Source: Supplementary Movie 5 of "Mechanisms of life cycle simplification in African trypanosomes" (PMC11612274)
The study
The authors compare genomes of tsetse-transmitted (pleomorphic) and non-tsetse-transmitted (monomorphic) Trypanosoma brucei, then use CRISPR-Cas9 to swap gene versions in a pleomorphic line and test development and motility.

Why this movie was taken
It belongs to a five-movie set on Tb927.11.3400 (FAZ41, a flagellum attachment zone component). Here, bloodstream-form T. brucei EATRO 1125 AnTat1.1 J1339 cells first had their FAZ41 replaced by the T. b. equiperdum type OVI sequence, then received the T. b. brucei sequence back (add-back). Live cells in HMI-9 medium under a sealed coverslip were filmed at 40x, one image every 0.25 s for 100 images (about 25 s; this file has 99 frames). Images were background-subtracted and inverted, so the background is dark. There is no fluorescent marker: circles and coloured lines are a TrackMate overlay of detected spots and their tracks; the colour code is not stated. Single panel; no printed clock or scale bar.

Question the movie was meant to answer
How do cells of this add-back line move, for comparison with the other FAZ41 lines?

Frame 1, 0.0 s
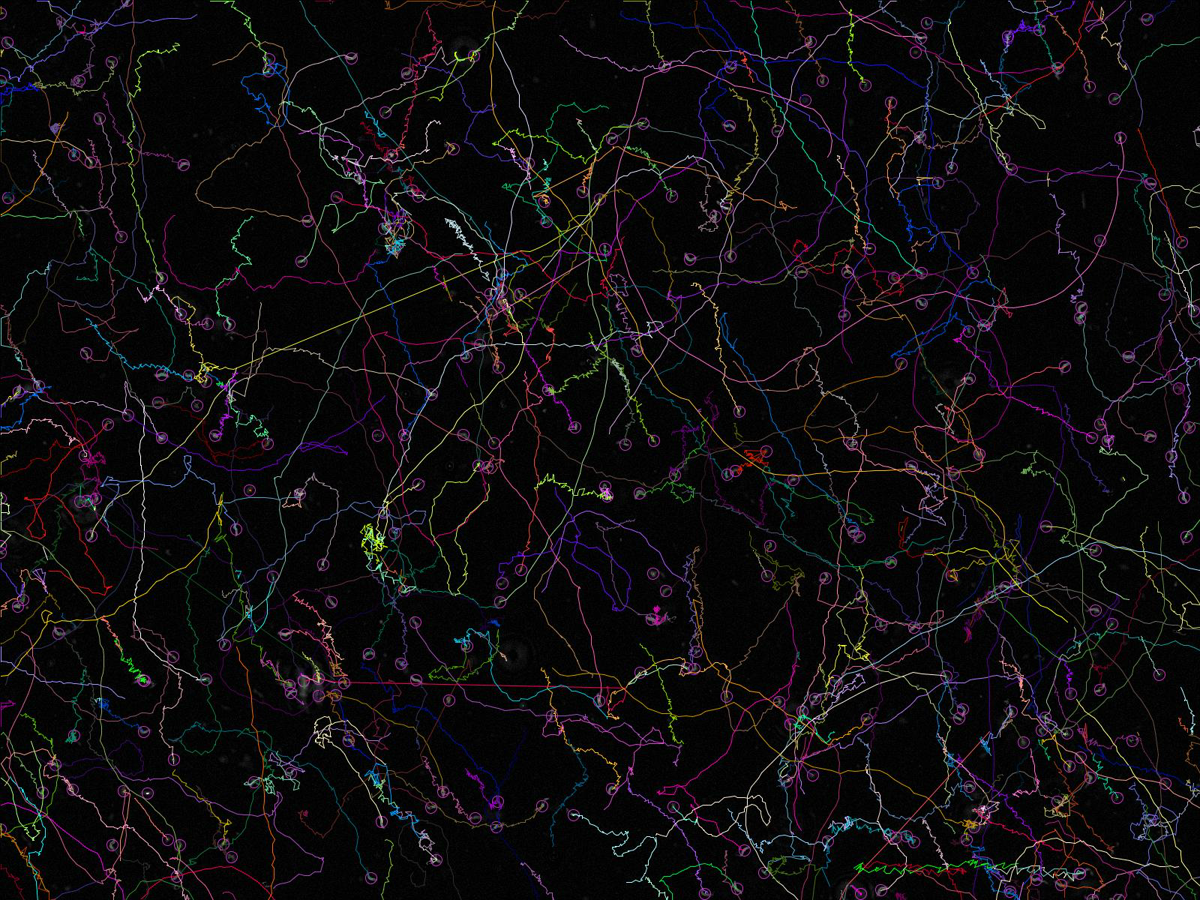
These are bloodstream-form *Trypanosoma brucei*, single cells each driven by one flagellum that runs along the body, held there by the flagellum attachment zone (FAZ), a cytoskeletal and membrane junction. In other work on trypanosomes, dynein-powered waves running from flagellar tip to base pull the cell forward, tip first, and the attachment makes the whole body twist with the beat. Base-to-tip waves or irregular beating make cells reverse, tumble and reorient. FAZ41 belongs to this junction, so altering it could change how beating becomes travel. This line carried the *T. b. equiperdum* type OVI version and then regained the *T. b. brucei* sequence; comparison with the other lines tests whether motility follows that sequence.

At the start the parasites are dispersed, mostly as single cells, in liquid medium. One frame cannot show motion, but the overlay already draws whole trajectories, previewing the coming 25 s. The population is mixed: some cells will swim persistently along long, smooth arcs, while others wriggle within compact, jagged knots, probably tumbling or stuck. Fine zigzags probably reflect body wobble sampled more slowly than the beat, and a few ruler-straight segments are probably linking errors between cells. Beating itself is not resolved, and this movie alone cannot show rescue.

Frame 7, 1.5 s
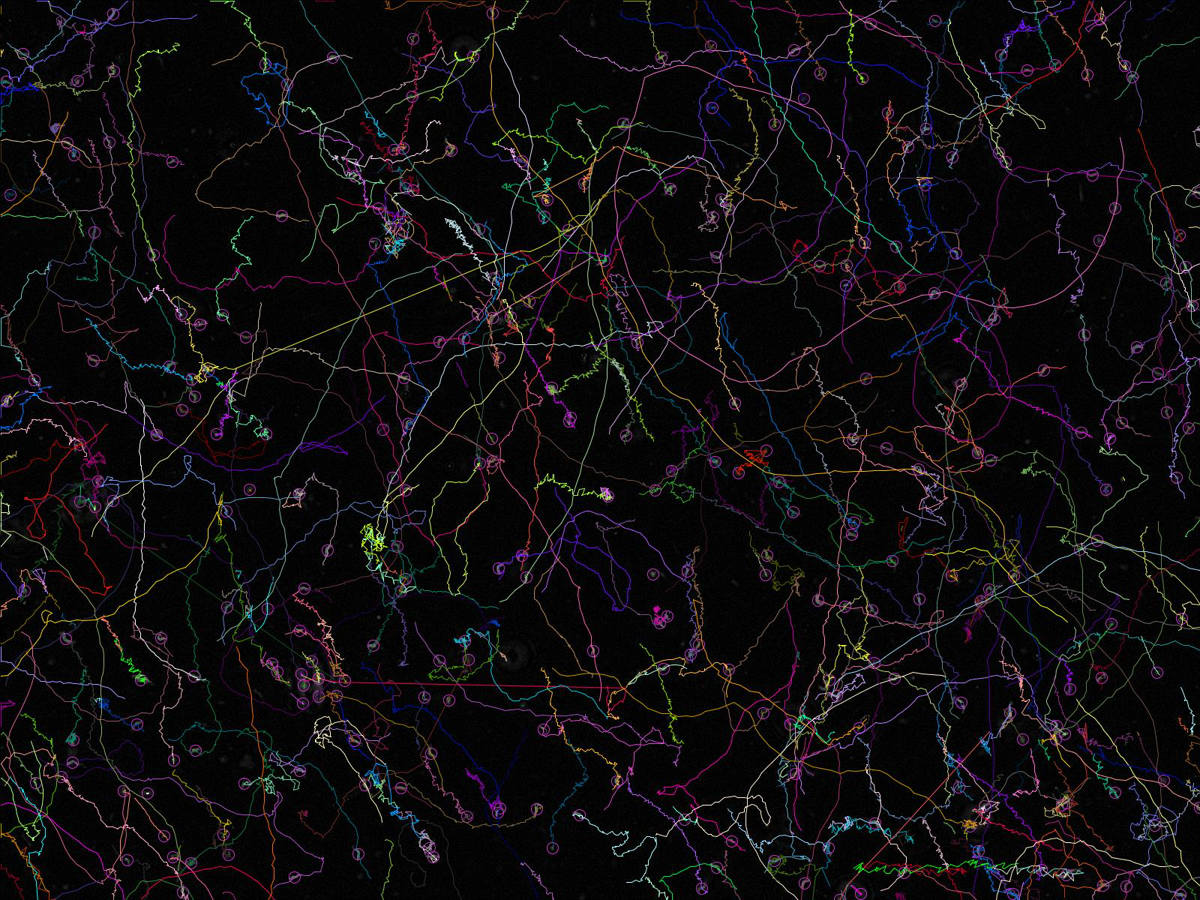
The parasites are already splitting into travellers and non-travellers, as the mixed trajectories suggested. Over 1.5 s several cells advance step by step along smooth paths without visibly doubling back; roughly a fifth of the tracked cells cover at least two marker-circle widths. In these cells tip-to-base waves probably dominate, and the flagellum, coupled to the body through the FAZ, turns beating into net forward motion. Nearby swimmers head in different directions, so they propel themselves. The medium is not still, however: faint suspended particles drift together by about 0.3 width per second, so a small advance along that common direction can be carriage rather than swimming.

Others hardly leave their place. A cell on a compact knotted path near the middle could be tumbling with an unproductive beat or partly held. The isolated marked object in the left-centre of the field is smaller and more compact than the swimmers and does not move with the drift, so it is probably debris or a dead, rounded cell stuck to the glass. Clear reversals are not evident in this short interval, and 1.5 s is too brief to judge how long runs persist.

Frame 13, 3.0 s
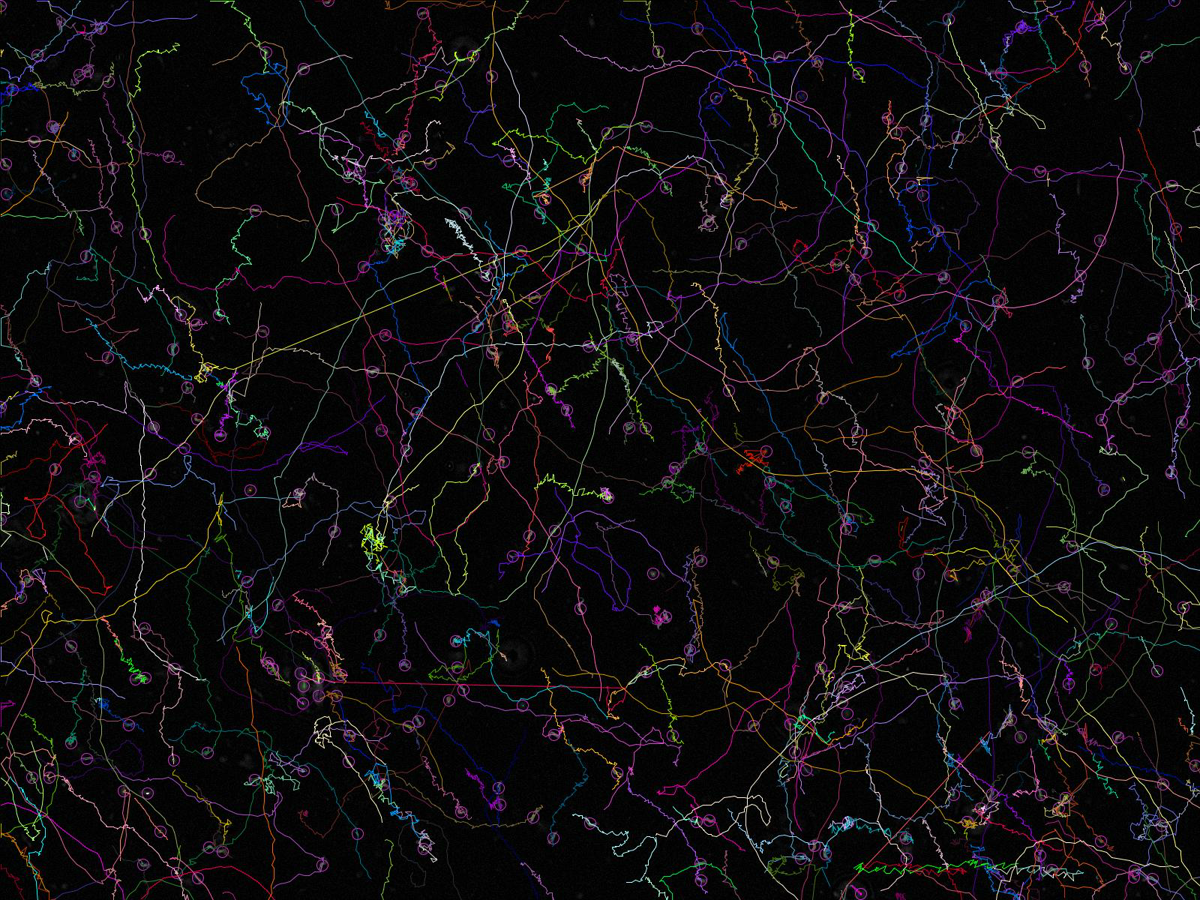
The travelling parasites are sustaining forward swimming. One cell just left of the upper centre moves steadily along a smooth path for about four marker-circle widths, without an evident pause or reversal. Another nearby follows its own shallow curve over a shorter distance. Steady progress suggests that tip-to-base waves continue to dominate, because frequent switching to base-to-tip beating should interrupt or turn the path. The gentle curvature may come from the asymmetric, laterally attached flagellum or from swimming close to the glass.

The cell near the middle remains within its small area, as a tumbling or partly held cell would. The isolated left-centre object still shows no displacement and no change of shape while loose particles around it drift on, which fits something stuck to the glass better than a cell beating in place. Dividing cells with two flagella could also travel poorly, but division state is unreadable here. The contrast therefore reflects variation within one line and cannot by itself be assigned to FAZ41.

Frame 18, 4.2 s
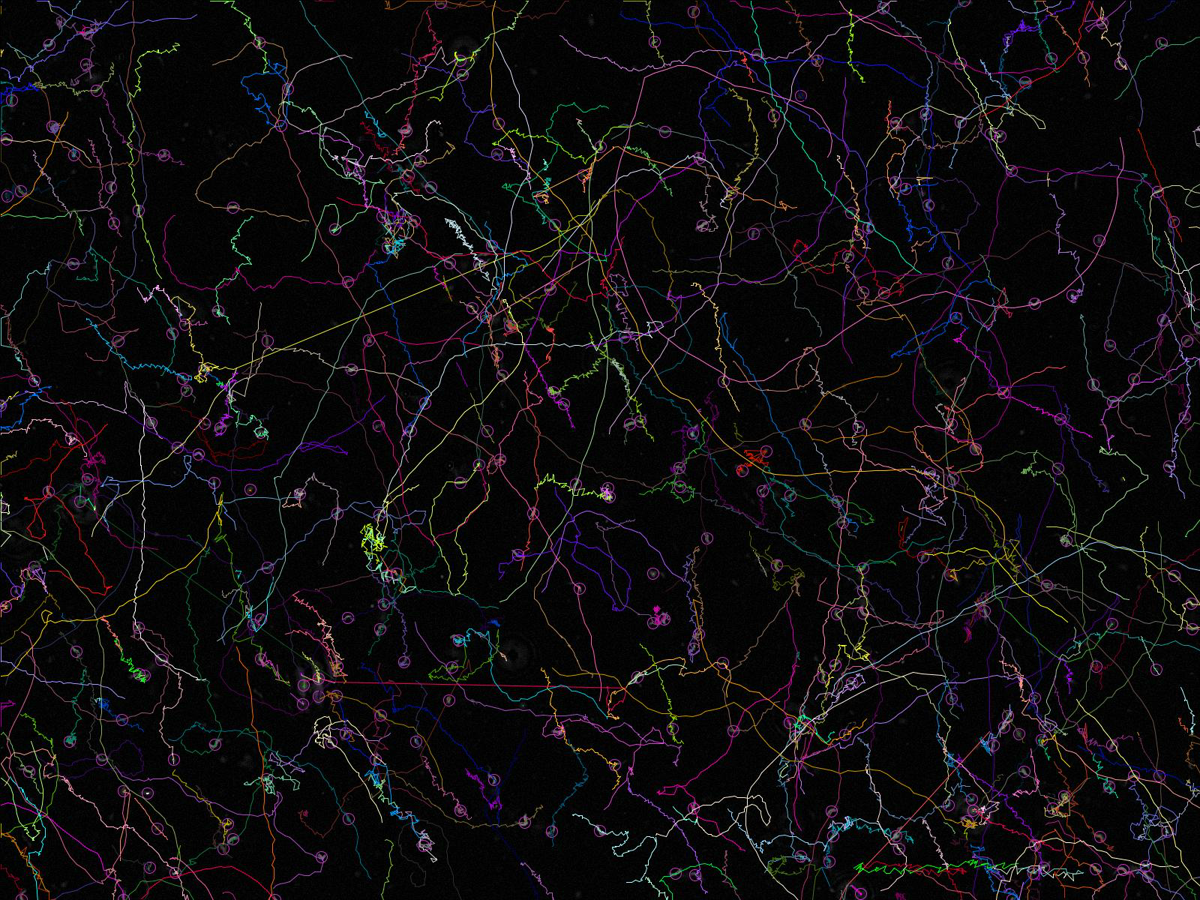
The parasites now show a graded spread in forward progress rather than a clean split into swimmers and non-swimmers. Over 1.2 s, one cell near the upper centre advances about four marker-circle widths along a smooth path, and one left of centre about three. Several others, including cells in the right half, gain only about one to two widths. Such a spread could reflect differences in beat frequency or in the share of time spent on tip-to-base waves. Drag near the glass, or swimming partly out of the focal plane, could also shorten a cell's measured advance.

In the upper left, a cell that has just swum round a tight curve stalls and then only jitters for several samples. This interrupts a run without yet showing what follows; opposing waves that cancel each other, or a brief contact with the glass, would both stop it.

The isolated left-centre object has still not shifted after 4 s, which strengthens the case for something stuck to the glass. A lower-right cell also holds its place, though its marker lies by a longer trajectory; if that track is its own, its immobility is temporary.

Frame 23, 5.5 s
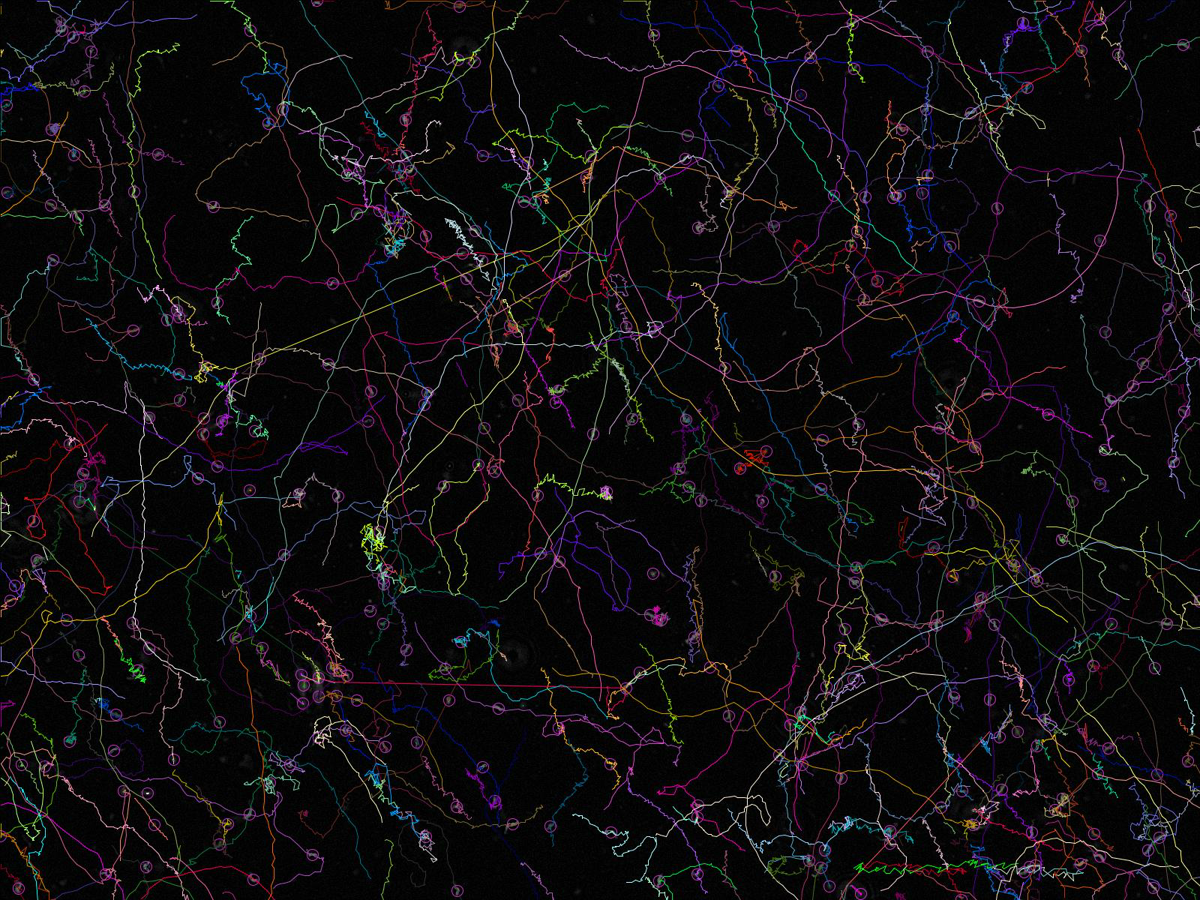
The parasites keep swimming at unequal speeds, with no coordinated change across the population. Left of the upper centre, one cell appears to cover about four marker-circle widths while a neighbour crosses its heading at a right angle and gains about two. Farther left, a cell on a long, smooth arc manages only one to two. A smooth path therefore does not mean a fast cell: beat direction can be stable while wave frequency, or the thrust gained per wave, differs. In other work, trypanosomes with the same beat frequency also swam at different speeds (PMC4752354).

The upper-left cell that had stalled now leaves on a new heading, more than a right angle from its arrival. This run, one-second stop and new run is what a few reverse beats followed by renewed tip-to-base waves would give (PMC3499580), although a stuck tip that lets go would look similar.

The isolated left-centre object is not unique: other compact bodies, including one right of the upper centre, also stay fixed. Free dead cells should be carried along by the slow drift of the medium, so these are probably held on the glass. The cell near the middle still jitters in place, more consistent with beating without progress.

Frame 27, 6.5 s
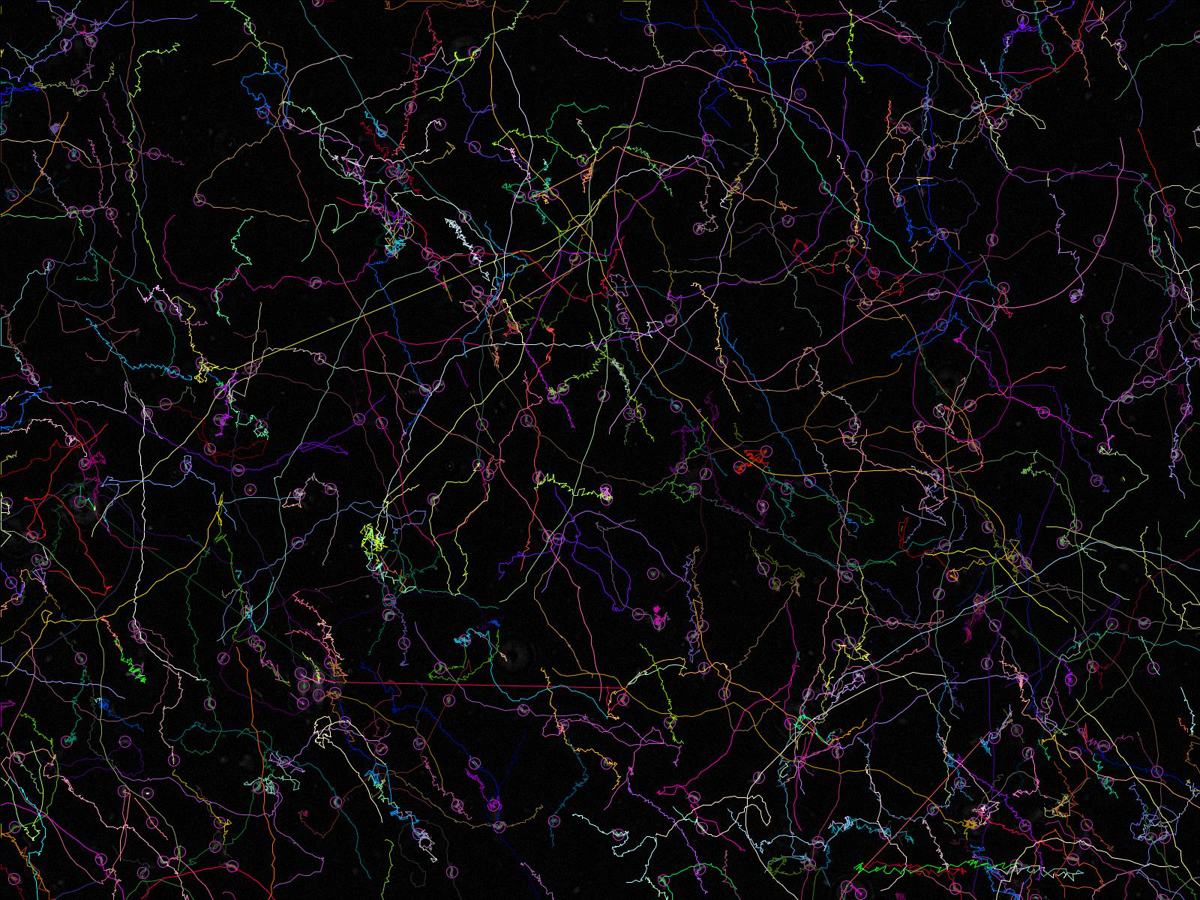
The parasites continue in the same mixed state, and the swimmers hold both heading and pace. A cell near the middle of the field covers about three marker-circle widths in 1 s, in roughly equal quarter-second steps. In other work, bloodstream forms beat many times per second, so each step averages several beats; the even pace suggests sustained tip-to-base waves without a long pause or switch. Slower cells on smooth arcs left of centre gain only one to two widths yet also keep advancing, which fits weaker thrust or higher drag better than frequent reversals.

Left of centre, two cells appear to pass close together and continue on separate headings, so such proximity need not halt or align them. The isolated left-centre object is still fixed, as is another between it and the middle, while neighbours travel on. I see no clear stop or reversal among these swimmers, and the cause of their speed differences remains open.

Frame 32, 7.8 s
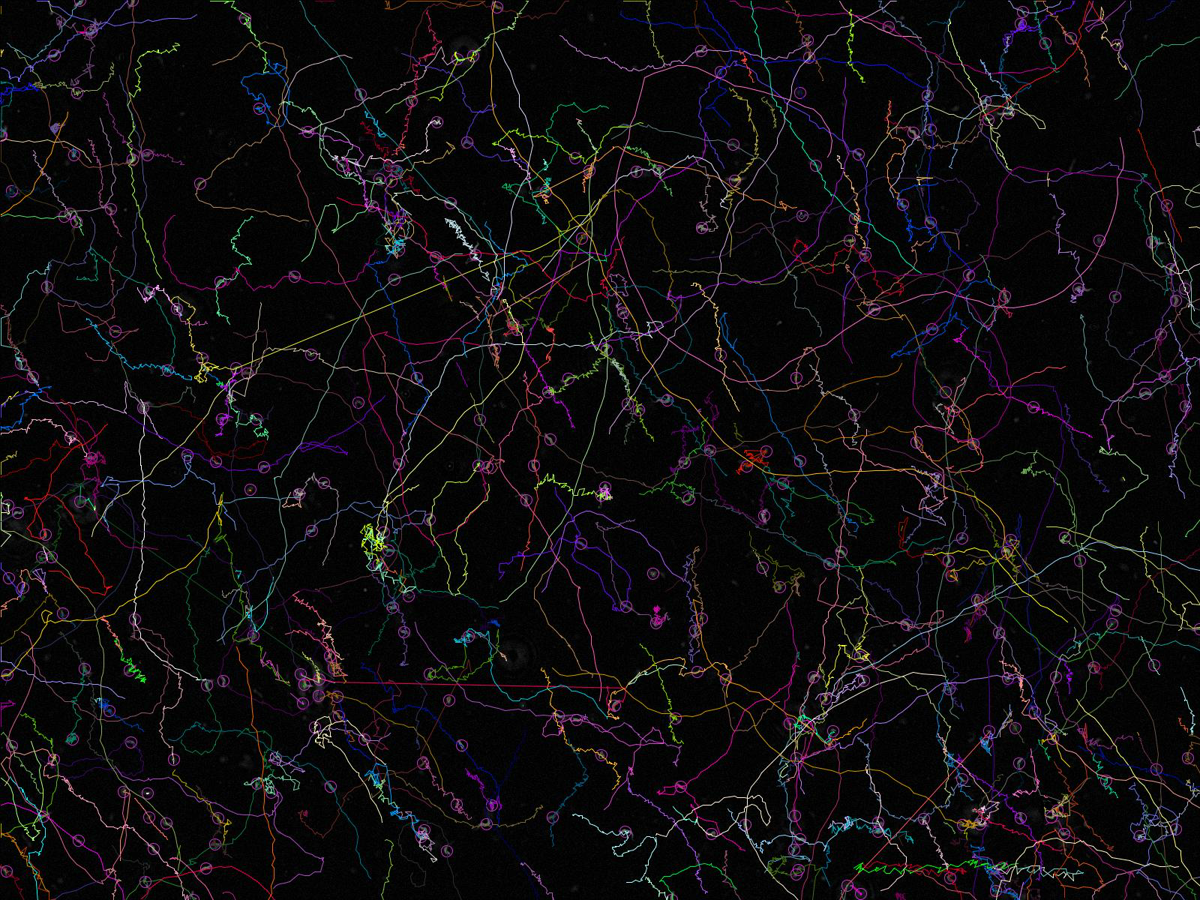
The parasites remain in the same mixed state, and how much a cell advances now seems to go with how straight it swims. Left of the middle, one cell travels about three to four marker-circle widths in 1.25 s without a visible pause, and another farther left gains about two to three. Their tip-to-base waves are probably still sustained, with each twist of the body spent on forward travel.

A cell between these swimmers and the centre, on a finely jagged path, instead shifts slightly to and fro and nets less than about one width. Another on a zigzag path near the centre also gains little. Such cells may be alternating beat direction or bending vigorously while partly held; body bending alone can move the detected centre this far, and the slow drift of the medium supplies part of their net shift, so this is not proof of reversal.

The isolated left-centre object is still fixed after nearly 8 s with no visible bending, unlike the jittering cells. Any role for FAZ41 in this spread remains untested here.

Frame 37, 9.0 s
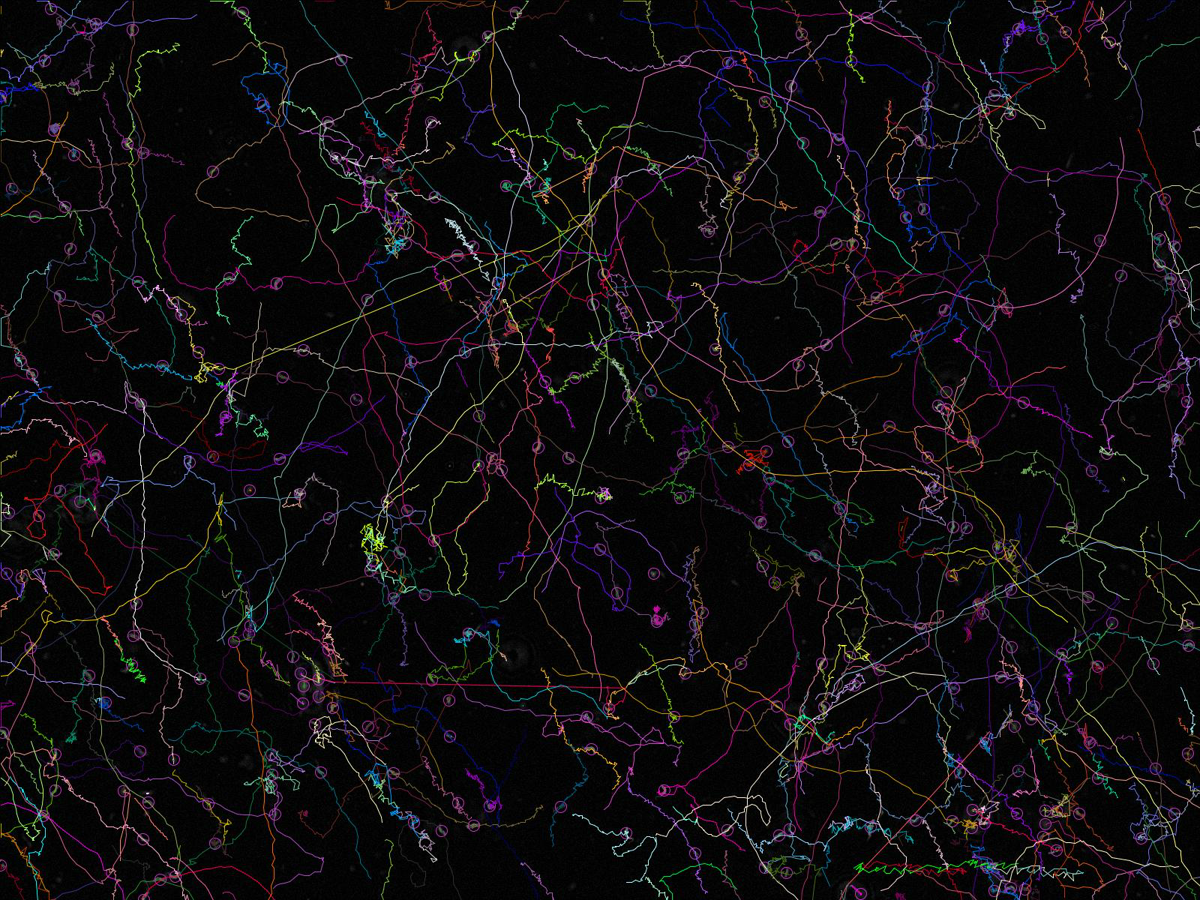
The parasites remain in the same mixed state, though one cell now shows how they change direction without stopping. In the upper left, a slow swimmer moves out of a bend in its path, gaining only one to two marker-circle widths at an even pace and without visibly backing up. Tip-to-base waves probably continue while the beat becomes more asymmetric, or while the glass steers the cell; a brief beat switch between quarter-second samples cannot be excluded. Toward the lower right, by contrast, a straighter swimmer appears to advance three to four widths in fairly even steps.

Two bodies just right of and below the middle hold position in different ways. One, on a tiny jagged track, keeps changing shape and shifting within its small area, as a live cell beating while held would. The other is a faint compact body with no displacement or visible bending, like the isolated left-centre object, and may be debris or a dead cell on the glass. These differences within one line still say nothing specific about FAZ41.

